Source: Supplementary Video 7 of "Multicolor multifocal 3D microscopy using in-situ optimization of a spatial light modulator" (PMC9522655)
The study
The authors build a fluorescence microscope that records nine focal planes at once on one camera, and switch the pattern on a spatial light modulator so that several colours can be imaged in turn.

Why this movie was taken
It is a proof-of-principle test on a living two-species sample. E. coli MG1655 carrying a GFP plasmid (green, 512 nm channel) were mixed with HEP G2 human liver cancer cells stained with the nucleic acid dye SYTO 62 (red, 671 nm channel). The liver cells had been detached with trypsin and suspended in buffer; the mixture was dropped on a coverslip. Single panel: an overlay of the central focal plane (z = 0) only, from both channels. The two colours are taken one after the other, 100 ms exposure each, with a 135 ms wait before each, so roughly 0.5 s per two-colour cycle (calculated). Subimage field about 27 µm wide; no clock or scale bar is visible.

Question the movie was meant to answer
How are the bacteria and the liver cells placed relative to each other over time, and does either affect the other?

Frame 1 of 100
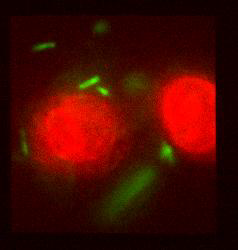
The system is a two-species suspension. Human liver cancer cells (HepG2) carry SYTO 62 on their DNA and RNA, and E. coli MG1655 carry cytoplasmic GFP. Trypsin cuts the adhesion proteins that spread the liver cells, so they round up, as the two here have. Their strongly stained bodies are about 10 µm across. In the left cell, the brightest part is probably the nucleus and the fainter surround RNA-containing cytoplasm, though saturation and out-of-focus light blur that boundary.

MG1655 can swim with rotating flagella at roughly 20 µm/s, fast enough to smear over about 2 µm during one exposure. The crisp rods, about 2–3 µm long, are therefore moving slowly or not at all at this instant, perhaps stuck to glass or a cell. Two lie at the left cell's upper border, another flanks it, and a compact one sits against the right cell, possibly tilted toward the optical axis. Diffuse bacteria lie above or below this plane; the long one may be a filament or an undivided chain, enlarged by defocus.

The movie spans under a minute if each frame is one cycle, so it can test swimming, tumbling, contact and displacement, but hardly growth or infection. Closeness in one plane does not yet prove attachment.

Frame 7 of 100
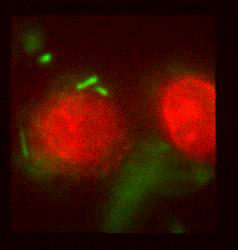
The bacteria now sort into held and mobile groups. Over about 3 s, the two rods at the left liver cell's upper border keep their angles and spacing, shifting together by only a few tenths of a micrometre, and the flanking rod also stays put. Free 2–3 µm rods should visibly jiggle and turn by Brownian motion in that time, so these are probably stuck to the glass or the cell surface; one plane cannot say which.

The bacterium beside the right cell first shows a fan-like outline, then appears as a clear rod at a new angle, and is lost from focus by frame 6. This fits a loosely tethered cell pivoting and then leaving, although one bacterium may have replaced another. Others, above the left cell, change place between frames, too sparsely sampled to separate swimming from drift.

Neither liver cell is displaced. Both dim, probably through SYTO 62 bleaching, and as saturation eases, the right cell shows brighter internal patches, possibly RNA-rich nucleoli.

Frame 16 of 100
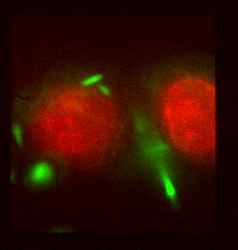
The long E. coli behaves like a filament held near one end and free at the other. One end keeps its place by the right liver cell's lower border, where a second, short rod also lies, while the other swings through roughly 55° in about 4 s, always the same way, and its visible length shortens from about 12 to 7 µm as it tilts through the focal plane. Neighbouring focal planes recorded at the same moments show its body as one straight, thin line, which supports a filament or undivided chain over a clump. Brownian motion alone should turn a tethered rod this long only about 10° in that time, so flagella or local flow probably drive the swing. Attachment to the liver cell rather than nearby glass remains unproven.

In the last half-second the left liver cell shifts by about 1 µm while the right one stays put, so stage drift is not the cause. The flanking rod climbs about 1.6 µm, whereas the upper rods move only a few tenths of a micrometre and turn clockwise by about 5°. A cell beginning to roll with bacteria attached would fit, but the two colours are taken about a quarter-second apart, so one step cannot settle it. Below the cell, a diffuse bacterium sharpens into a bright disc, probably a rod seen end-on.

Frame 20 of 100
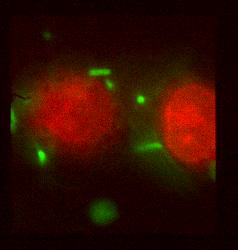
The left liver cell now turns and carries its bacteria with it. Over roughly 2 s it rises about 1.4 µm, its two upper rods turn clockwise together, by about 20° and 15°, and the flanking rod and the lower bacterium climb with the cell's edge, fastest in the last step. Two separate rods turning alike strengthens adhesion to the cell over fixed attachment to glass. The right cell moves the opposite way by almost as much, about 1.2 µm, so stage drift alone cannot explain the motion; the pair swings as two loosely held bodies might in a local flow. A flagellar push is also possible, since a swimmer's thrust (about 0.5 pN) could in principle move a weakly held cell this size at 1–2 µm/s.

The long E. coli keeps swinging past the right cell's border and leaves focus, though neighbouring planes still show its straight body there. The short rod at the pivot stays behind with its own orientation, so it is a separate bacterium and not the filament's end. Between the cells, another condenses to a spot while moving upward, probably a rod tilting end-on. A mobile bacterium crosses focus near the right cell and disappears within about a second.

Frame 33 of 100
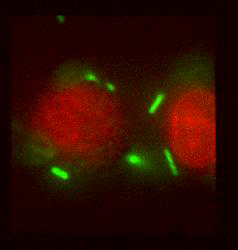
The left liver cell rolls partly back while the bacteria between the two cells rearrange. Over about 3–4 s the cell sinks by roughly 1 µm and its two upper rods turn counterclockwise together by about 15°, reversing their earlier turn, as passengers on one rolling surface would. The lower bacterium moves about 3 µm in the same sense round the cell's edge but turns by about 45°, three times as much, so it also pivots on its own and is probably tethered loosely.

For roughly 4 s the rod between the cells stays nearly end-on and leans slowly. Within the next 2 s it shifts about 2 µm toward the right cell and lies flat, about 3 µm long. Over the same 2 s, the longer upper rod on the left cell tips out of plane, and the rod by the right cell is replaced by one lying along that cell's border, with a separate compact body a few micrometres away. Neighbouring planes show that body drawn out sideways, so it may be one end of the long, steeply tilted E. coli, which had fanned out of focus beside the right cell; identities are uncertain across the jump. Refocusing cannot explain such in-plane turns; a local flow pulse or flagellar activity could.

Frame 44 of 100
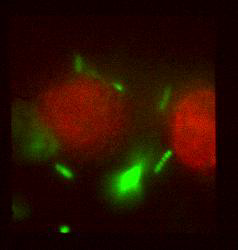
The E. coli by the right liver cell behaves like a rod tethered at one pole. Its upper pole stays at that cell's border while the free end swings about 60° within roughly 1 s; the rod then holds its new angle for over 4 s. When both liver cells shift sideways together by about half a micrometre, the pole follows, supporting attachment to the cell; this shared shift could be drift. In the last half-second the left liver cell alone jumps about 1.3 µm and its upper rods start to follow, while the right cell and its tethered rod stay, so that jump is not drift. The rod near the right cell's upper border leans one way, blurs, then leans back. Such different turns weaken the idea of one flow pulse; tethers and individual flagellar activity fit better.

Between the cells, the compact body moves down about 2.5 µm and becomes larger and saturated. Seconds are too short for GFP synthesis to explain this. Neighbouring planes show it drawn out into one straight line, so it is probably a single long E. coli seen steeply tilted, its GFP piling up along the viewing axis; a second rod briefly overlaps it. Other mobile bacteria come and go, one briefly touching the rod below the left cell, which barely moves. Contact is therefore often transient.

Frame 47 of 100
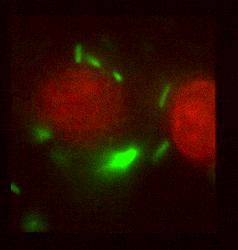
The two liver cells now move together, carrying most of their bacteria. Over about 1.5 s both move up by roughly 1.3 µm, the left one fastest in the last step. The three rods on the left cell's upper side and the rod tethered at the right cell's lower border move almost equally, as attached passengers would. Flow or stage drift could cause this, but the rod beside the right cell's upper border rises only about 0.5 µm. It is therefore probably held by the glass or loosely in the fluid, not by that cell.

The upper rods sharpen as the lower ones blur, which fits either a slight roll of the left cell or a shared change in height.

The saturated E. coli between the cells travels about twice as far, roughly 2.8 µm, while its outline turns about 25° toward horizontal. It moves as one body and outruns both cells, so neither holds it firmly. Elsewhere, unattached bacteria enter and leave the plane between frames.

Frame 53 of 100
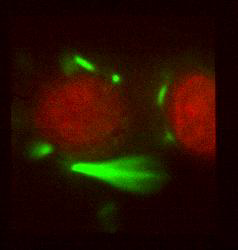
The saturated body between the liver cells shows itself as one long E. coli, a filament or undivided chain: seen nearly end-on, its GFP piled up along the viewing axis, so it looked short and bright. It now tips flat within about a second, extending to roughly 11–12 µm. Its tilt then reverses: the end near the right cell is sharp first, then the whole body is evenly defocused, then the opposite tip sharpens. A neighbouring plane shows the same body as one straight, thin rod while this plane shows it splayed, so the splay is defocus and not several bacteria. Incomplete division would give such length, but its cause is unknown.

Late in the interval, the left cell sinks by about 1.4 µm, and the filament's sharp tip and the lower-left bacterium sink too, suggesting shared flow or attachment. The right cell, which had risen about 0.9 µm in the first 2 s, stays still meanwhile, which excludes stage drift as the only cause. Its tethered pole roughly follows that rise, while the rod above it ends near its starting height, supporting that earlier distinction. On the left cell, the small upper rod turns end-on.

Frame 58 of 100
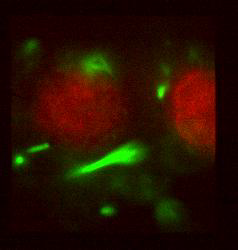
The long E. coli keeps its body straight and turns as a unit: over about 2.5 s it rotates roughly 25°, its right end rising toward the gap between the liver cells. It barely turns at first, then speeds up. Brownian rotation would give a free 12 µm rod only about 8°, so flow or flagella probably drive it. Its right end's splay narrows as that part nears focus, supporting defocus over several bacteria.

On the left liver cell, the two upper bacteria blur abruptly within about 1 s, while the lower-left rod had already sharpened gradually. This reverses the earlier focus pattern, so the cell may rock with its passengers, but the unequal timing also allows independent pivoting. Both liver cells rise only about 0.7 µm.

The bacterium tethered at the right cell's lower border vanishes within half a second. It is lost from every neighbouring focal plane as well, so it probably let go and left instead of only tilting away; that tether was temporary. Elsewhere, short bacteria near the upper left and below the filament reorient repeatedly with little net travel, more like tumbling or wobbling than directed swimming.

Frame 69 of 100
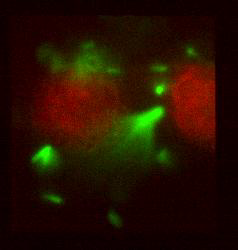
The long E. coli, 11–12 µm, comes flat into focus while it swings up and back by about 13°. A shallow narrowing shows about 2.5 µm from its left end, one cell length, clearly once and faintly once more but not in the frame between. An undivided chain, whose daughters have not separated, is therefore possible, but a smooth filament is not excluded. It then defocuses evenly, which means a height change, before fanning out over about 2 s. Its right end finally sharpens near the right liver cell, about 5 µm higher, while the rest stays blurred. Neighbouring planes show straight lines through this fan, so steep tilting, with another bacterium crossing the blur, explains it better than bending or wobble.

The lower-left rod turns by about 20–25° while the left liver cell barely moves, so the rod pivots on its own. Another bright bacterium joins or overlaps it at the end. The right liver cell rises a further 0.9 µm, but the bacterium beside its upper border tips end-on almost in place, so it is again not carried by that cell. A mobile one sharpens at that cell's lower border, then is gone within 1 s, another brief encounter.

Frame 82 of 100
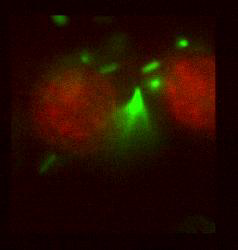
The long E. coli makes one quick turn and then parks. Within about 2 s it pivots roughly 30° toward upright, most of it in a single half-second, and its sharp end retreats about 2.5 µm from its closest approach to the right liver cell, so that end was not firmly attached there. It then holds its place for over 4 s. Brownian rotation should turn a body this long only about 10° in that time, so the pause does not require a tether. Its unchanged two-limbed fan favours steady tilt, with defocus splitting the blur, over bending or wobble.

The right liver cell rises about 1.3 µm, followed by the bacterium at its top and, less closely, the end-on one beside it. The rod between them swings about 45° nearly in place, so it is probably loosely tethered.

The bacterium overlapping the lower-left rod separates within a second and leaves focus, while the rod nearly keeps its angle. A mobile rod below the right cell travels about 2 µm/s for 2 s, slower than typical swimming, suggesting drift or weak propulsion.

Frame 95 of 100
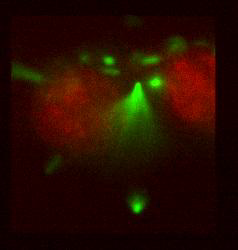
The left liver cell gains two apparent bacterial contacts. A 5–6 µm E. coli, long enough to be near division, comes into focus with one pole at that cell's upper-left border. It holds its angle for about 1 s, then swings its outer end down by roughly 30° over 2 s while the inner pole stays nearly in place. This suggests polar tethering, though the glass could also hold it. A compact bacterium also sharpens beside the upper rods and remains there for over 2 s, longer than the earlier passing encounters.

The long E. coli stays parked, its tip shifting only about 0.4 µm. Brownian turning over the combined 11 s pause should reach about 15–20°, so a weak tether now looks somewhat likelier. A bright bacterium comes up to its lower side, lingers there for about 2 s, then leaves at up to 5 µm/s, changing height as it goes; the long body does not visibly respond.

The rod beside the right liver cell rocks and refocuses with little net travel, as a loose tether allows. Other bacteria pass through the open fluid without visibly moving either liver cell.

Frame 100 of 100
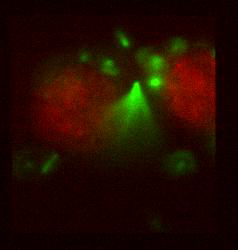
The long E. coli at the left liver cell's upper-left border was not firmly tethered, correcting my last note. Within half a second it turns about 40° and its inner pole moves roughly 3 µm. If the next rod is the same bacterium tilted out of plane, it advances about 4 µm along its axis in another half-second. That 8 µm/s favours swimming, and it is then lost from view. Below the cells, another rod tips flat, travels 1–2 µm per step, apparently turns about 70° and fades, as tumbling could produce.

Held bacteria behave differently. The rod beside the right liver cell tips end-on in one step and keeps its place, while its bright neighbour and the lower-left rod barely move. The long chain remains parked, now for about 13 s.

Neither liver cell is clearly displaced. Overall, brief encounters coexist with longer, probably loose tethering; earlier shared movements support adhesion for some bacteria, but injury or infection remains untested.

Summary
Trypsin rounded the HepG2 cells by cutting the adhesion proteins that spread them, leaving two weakly held bodies among GFP-labelled E. coli. At about 0.5 s per frame, the movie spans some 45–50 s. In the first 3 s, rods at the left liver cell kept their angles and spacing while others came and went. From about 7 to 10 s the left cell rose and turned clockwise with its upper rods while the right cell moved the opposite way by almost as much; over the next 6 s the left cell rolled partly back. At 21–23 s the left cell jumped first, then both moved with most of their neighbours. These bacteria behaved like loosely tethered rods, free to pivot on a moving support. An E. coli 11–12 µm long tipped flat near 24 s, turned toward upright around 35–37 s and then stayed parked between the cells; it is probably the same long cell that swung beside the right liver cell at the start. Near the end a probable swimmer left at about 8 µm/s. Both liver cells finished roughly 3 µm from their starting positions. SYTO 62 fell to about a third, equally in all focal planes, so bleaching explains it better than focus.

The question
The movie answers placement partly and mutual effect hardly at all. Bacteria lie mostly at liver cell borders, at several heights, or in the gap between them, with none clearly inside. Some stay for many seconds and follow the cell (frames 16–29, 44–47), supporting loose adhesion; others visit for a second or two (frames 20, 69) or leave (frames 54, 95–100). Opposite or one-sided shifts of the two cells (frames 20, 44, 53) exclude stage drift as the only cause, but cannot separate flow from bacterial pushing. Passing swimmers moved neither cell visibly. Closeness in these images cannot prove contact, and without controls or viability markers, injury, uptake and infection remain untested.

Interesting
Rods pivot about one pole and follow a liver cell, for example around frame 44, and one such tether ended abruptly near frame 54. This could be type 1 fimbriae, whose tip adhesin FimH binds mannose on host surfaces (PMC11839208), although trypsin may have altered the receptors. I am moderately sure of tethering and unsure of the adhesin. Added mannose or a fimH mutant would test it; a motA mutant would show whether flagella drive the pivoting.

One E. coli is several times normal length. A narrowing about one cell length from its end shows only in passing (frames 60 and 62), so it may be a chain that failed to separate or a smooth filament, perhaps stressed by plasmid or antibiotic. Length and straightness are fairly certain, because neighbouring planes show one thin rod; the chain is not. Membrane and DNA dyes would reveal septa and nucleoids; plasmid-free cultures would test the cause.

The right liver cell contains SYTO 62-bright patches (frame 20), possibly RNA-rich nucleoli. Confidence is low because the focus changes. Fibrillarin labelling, or RNase treatment after fixation, would test it.

